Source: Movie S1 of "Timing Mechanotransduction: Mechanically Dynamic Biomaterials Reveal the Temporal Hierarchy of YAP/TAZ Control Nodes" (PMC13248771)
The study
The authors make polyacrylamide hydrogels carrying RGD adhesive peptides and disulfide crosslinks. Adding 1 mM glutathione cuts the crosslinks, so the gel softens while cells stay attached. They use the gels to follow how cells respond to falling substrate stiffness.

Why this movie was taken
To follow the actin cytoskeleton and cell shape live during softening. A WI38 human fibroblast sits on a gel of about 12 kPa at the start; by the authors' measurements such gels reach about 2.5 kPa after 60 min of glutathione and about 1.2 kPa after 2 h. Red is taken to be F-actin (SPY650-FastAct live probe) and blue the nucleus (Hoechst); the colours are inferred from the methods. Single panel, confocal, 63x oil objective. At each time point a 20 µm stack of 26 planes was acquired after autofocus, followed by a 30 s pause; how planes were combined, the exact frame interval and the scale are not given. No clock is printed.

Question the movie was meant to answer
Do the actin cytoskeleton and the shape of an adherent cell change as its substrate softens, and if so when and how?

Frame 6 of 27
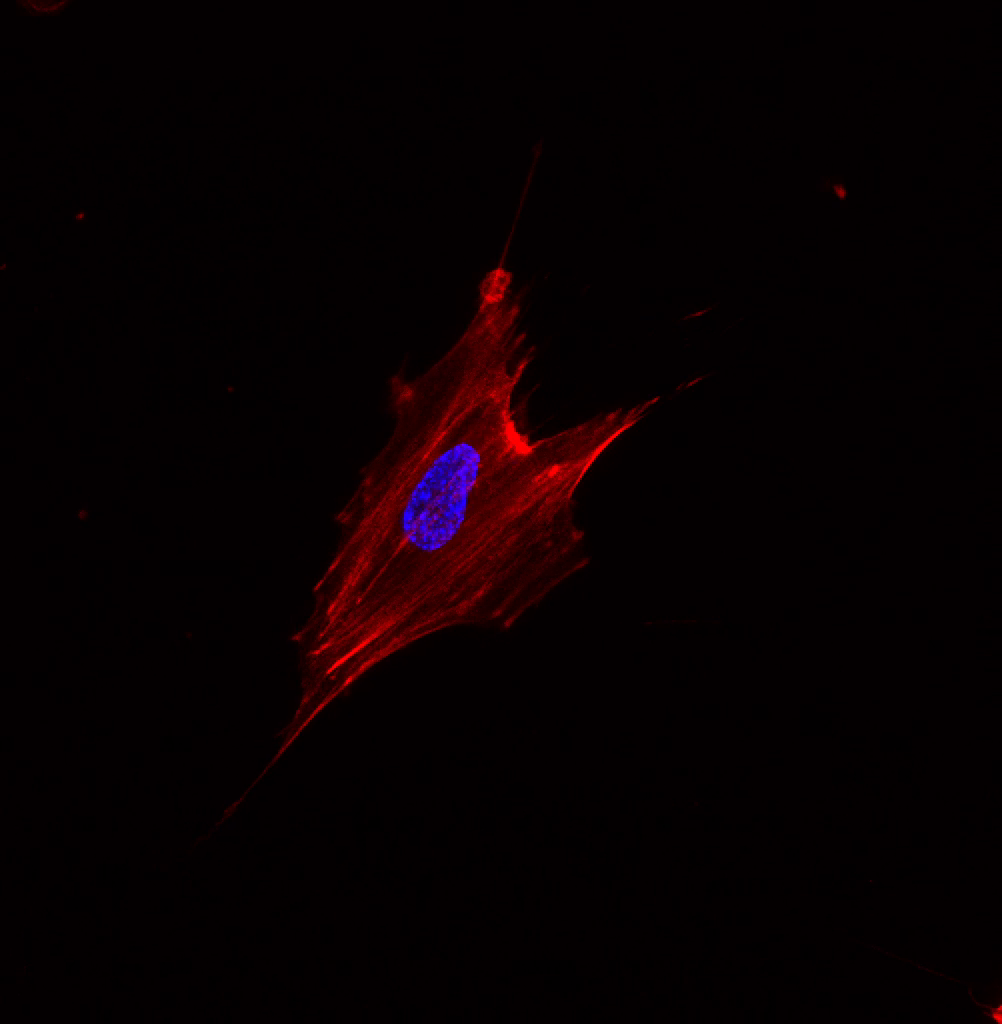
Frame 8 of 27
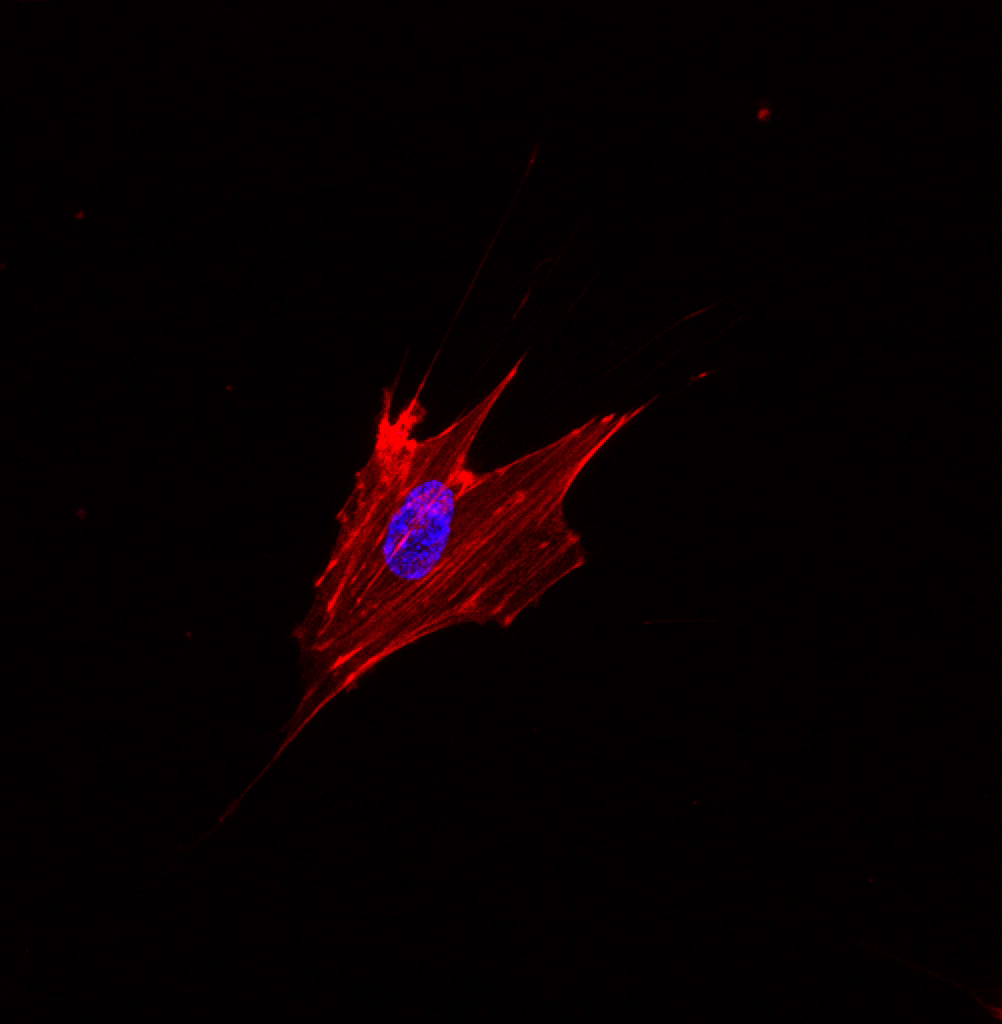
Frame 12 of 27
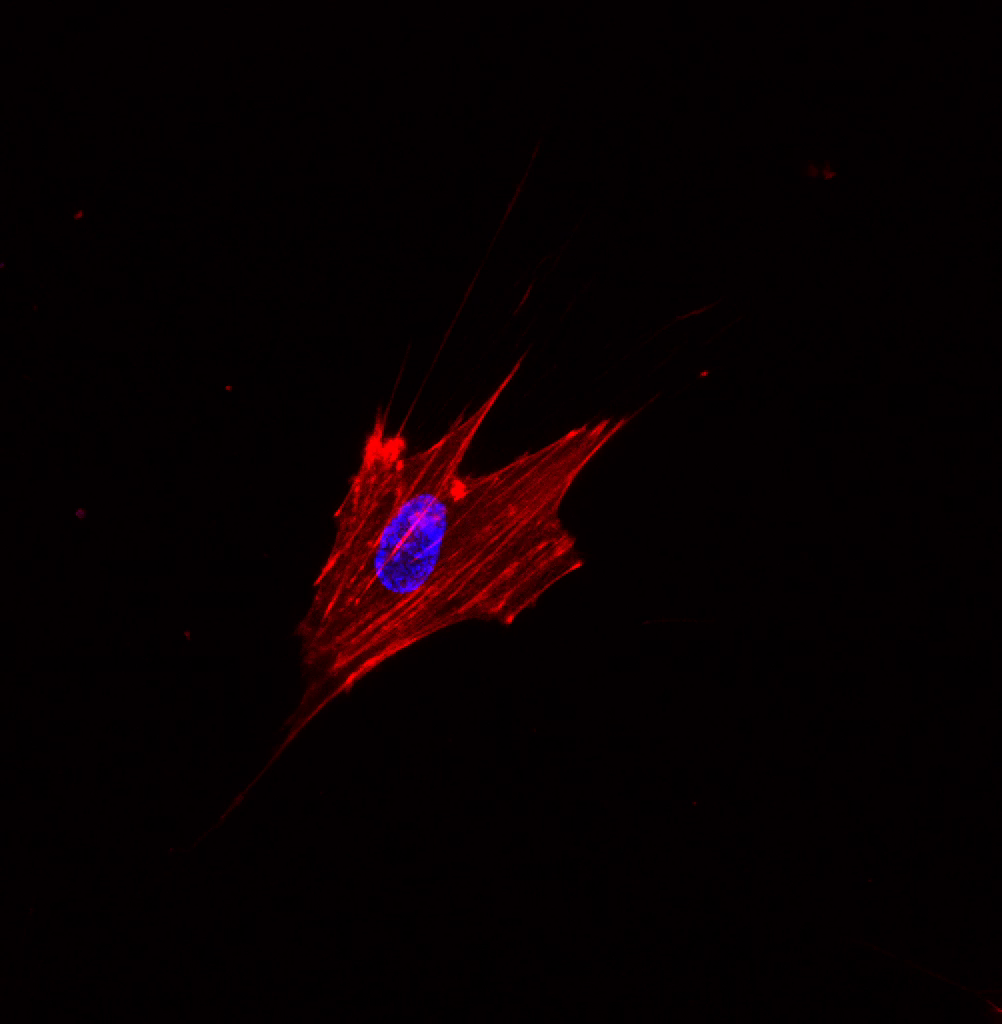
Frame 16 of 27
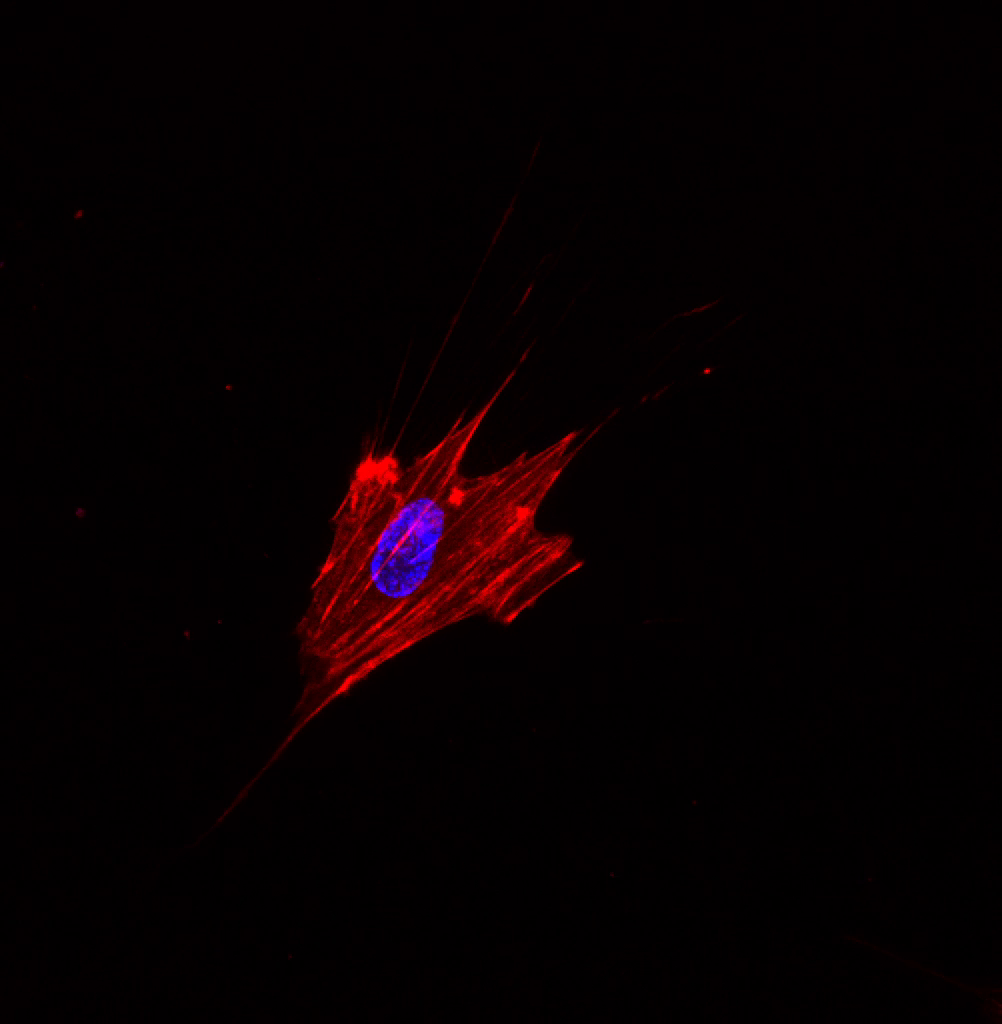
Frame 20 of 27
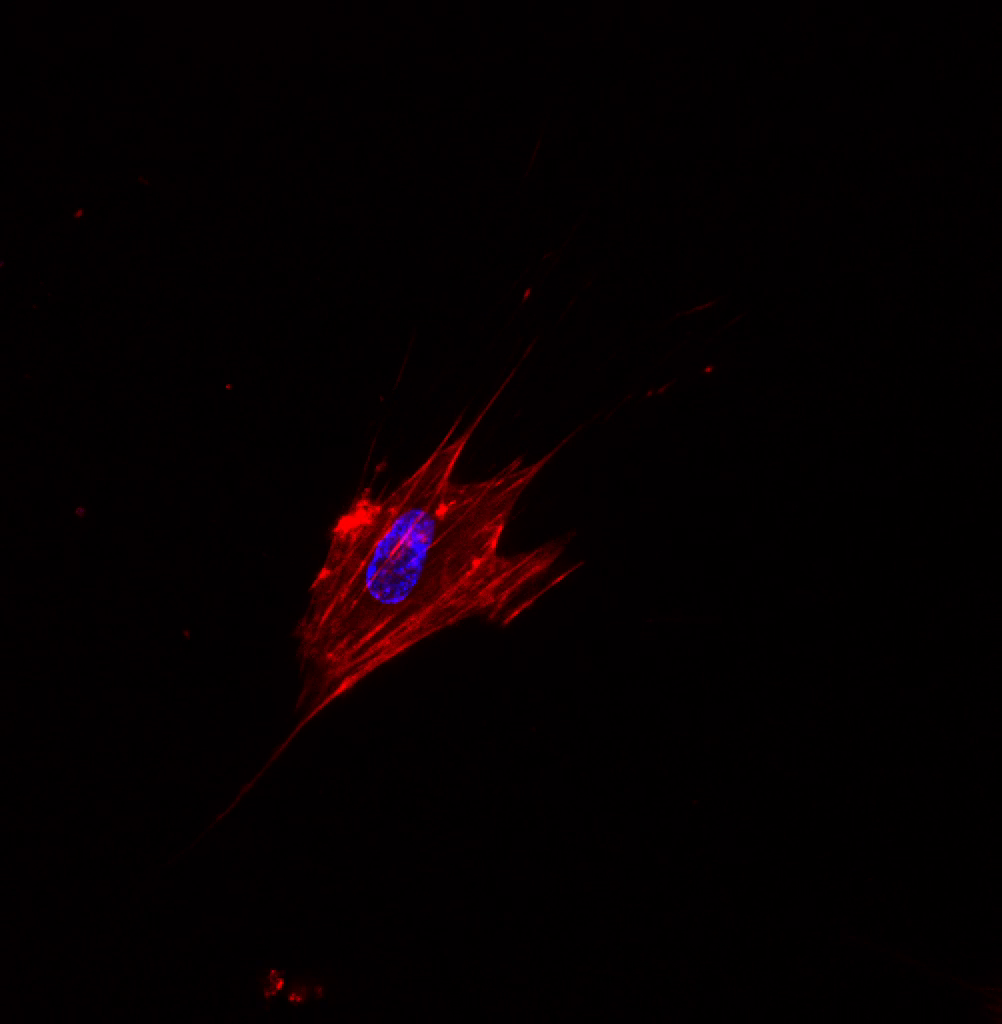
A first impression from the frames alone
F-actin remnants stay on the softened gel long after the cell body has left, so anchorage may fail inside the cell rather than at the ligand. Seen: streaks and spots carrying the F-actin probe remain near the old tips through about twenty later frames, while the margin withdraws by more than a nuclear length. Known: retraction fibres can stay attached by integrins, and RGD is not on the cut crosslinks. Inference: the weak link is probably the membrane tether or the actin-adhesion connection near the body, not integrin-RGD. Softening would then unload the cell without removing its outer contacts. Ordinary fibroblast retraction also leaves such fibres.

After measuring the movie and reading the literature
Actin-rich threads stay behind as cell retracts
As one fibroblast pulled in on a softening gel, actin-containing threads stayed near its old tips for about twenty frames, clearly at four tips and more faintly at five others, and one thread was seen to snap partway along; which bond failed, and whether softening mattered, was not tested.

When a spread fibroblast rounds up on a softening gel, does its grip fail at the gel or inside the cell? This movie of one cell shows what stays behind but not which bond broke. The deciding tests (integrin and membrane labels, gel beads, a non-cleavable gel filmed with glutathione) are not supplied.

The observation holds. In frames 23-27 four of nine old tips, the lobe and three corner tips, carry more actin-probe signal than any of 300 off-cell boxes. The other five exceed the 95th percentile but not the maximum, and tips were chosen with the late image in view. Two of those five still look tethered to the body, and the tail left little. The body edge ends 280-380 px from the lobe and corner tips, over two original nuclear lengths, while debris spacing is constant to within 1 px.

The remnants look like retraction fibres. The lobe fibre is continuous in frames 8-16 and loses its middle at frames 17-18, leaving a distal stub: one break of one resolved. Others thin or bead. The corner streaks seem cut off in frame 6, but faint lines toward the body appear in frames 7-10, so that gap is not a proven break.

All four remnants tracked shift outward or upward by about 3-9 px while debris stays still. Recoil of an unloaded gel would do this. However, the corner spot's distal end moves only about 2 px between frames 8 and 27 while its centroid moves 9, so condensation or shortening may explain much of it.

The interpretation is partly supported: some outer contacts persist and one fibre failed inward of its tip. But it failed about ten frames after the edge moved, so its rupture did not start the retraction, and thin tips can hold while larger adhesions slip. In Movie S2 bright vinculin patches stay at the cell edge and only faint fibres trail; the authors describe inward crawling, then disassembly. Neither other movie repeats the tip-plus-break pattern.

A role for softening is untested. A detached streak of unknown origin is present in frame 1. The nearest paper opened shows fibroblasts leaving integrin-anchored, sometimes pearled tracks in ordinary migration, without F-actin; HeLa cells and myoblasts give related cases. The source paper does not mention remnants in what I read; Figs 4, 5 and supplementary images were not viewed. What remains new is an unreported example, in one cell, of a known behaviour.

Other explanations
1. First reader's stronger reading, that load-bearing anchorage is lost inside the cell rather than at integrin-RGD: about 0.25 as the main route, compatible with the best explanation. For: retained tips; 1 of 1 resolved break lies mid-fibre. Against: that break came about ten frames after the edge had moved; the frame-6 corner gaps are refilled by faint lines in frames 7-10; thin tips can hold while larger adhesions slip or release; Movie S2 and the source text place bright adhesions at the cell edge.
2. Softening-specific: about 0.1, untested. For: retraction occurs during softening; the paper reports no significant GSH effect on non-degradable gels. Against: such fibres form in ordinary migration and in Accutase and mitotic rounding; one streak predates the retraction.
3. Stuck dye or debris: under 0.05 for the lobe and corners, higher for the five weaker tips. Against: continuity with the body.
4. Outward shift without gel recoil (condensation, shortening, bead sliding): about 0.45. For: distal ends move less than the spot centroid. Against: separate remnants shift alike while debris does not. Drift and lateral swelling unlikely.

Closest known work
Nearest: PMC10431708 (passages opened). Migrating fibroblasts leave tracks from retraction fibres, anchored through integrin beta5, with occasional pearling. Same: fibroblast, persistent remnants, beading. Differs: migration on glass; no F-actin in tracks.
PMC5550483 (passages opened): LifeAct C2C12 on a gel softened from 11 to 4 kPa; some contacts stay pinned after others detach, then the cell rounds. Differs: no remnants described in the passages read.
PMC10165398 (passages opened): rounding HeLa cells leave retraction fibres; tips stay in mitosis, slip under Accutase. Differs: no softening.
PMC10920918 (passages opened): integrin-anchored retraction fibres often break off.
PMC11473597 (passages opened): beads-on-a-string retractosomes from broken retraction fibres.
Left as new: actin-containing remnants, one mid-fibre break and an outward shift, in one cell on a softening gel.

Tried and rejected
First debris tracking used wrong coordinates and found only noise; redone. One registration failed on an argument error and was rerun. Whole-window lobe registration is unreliable because the fibre vanishes along its axis. Kymograph end positions depend on threshold and on the falling background pedestal; the mid-fibre kymograph gave no stable end. Movie S2 drift was not measurable and Movie S3 remnants are marginal. Corrected on re-checking: corner streaks are not shown to be cut off from frame 6, and all nine tips do not stand clear of every control box. Not done: blind choice of tips; count of inner contacts that slid or detached, which actin alone cannot show.

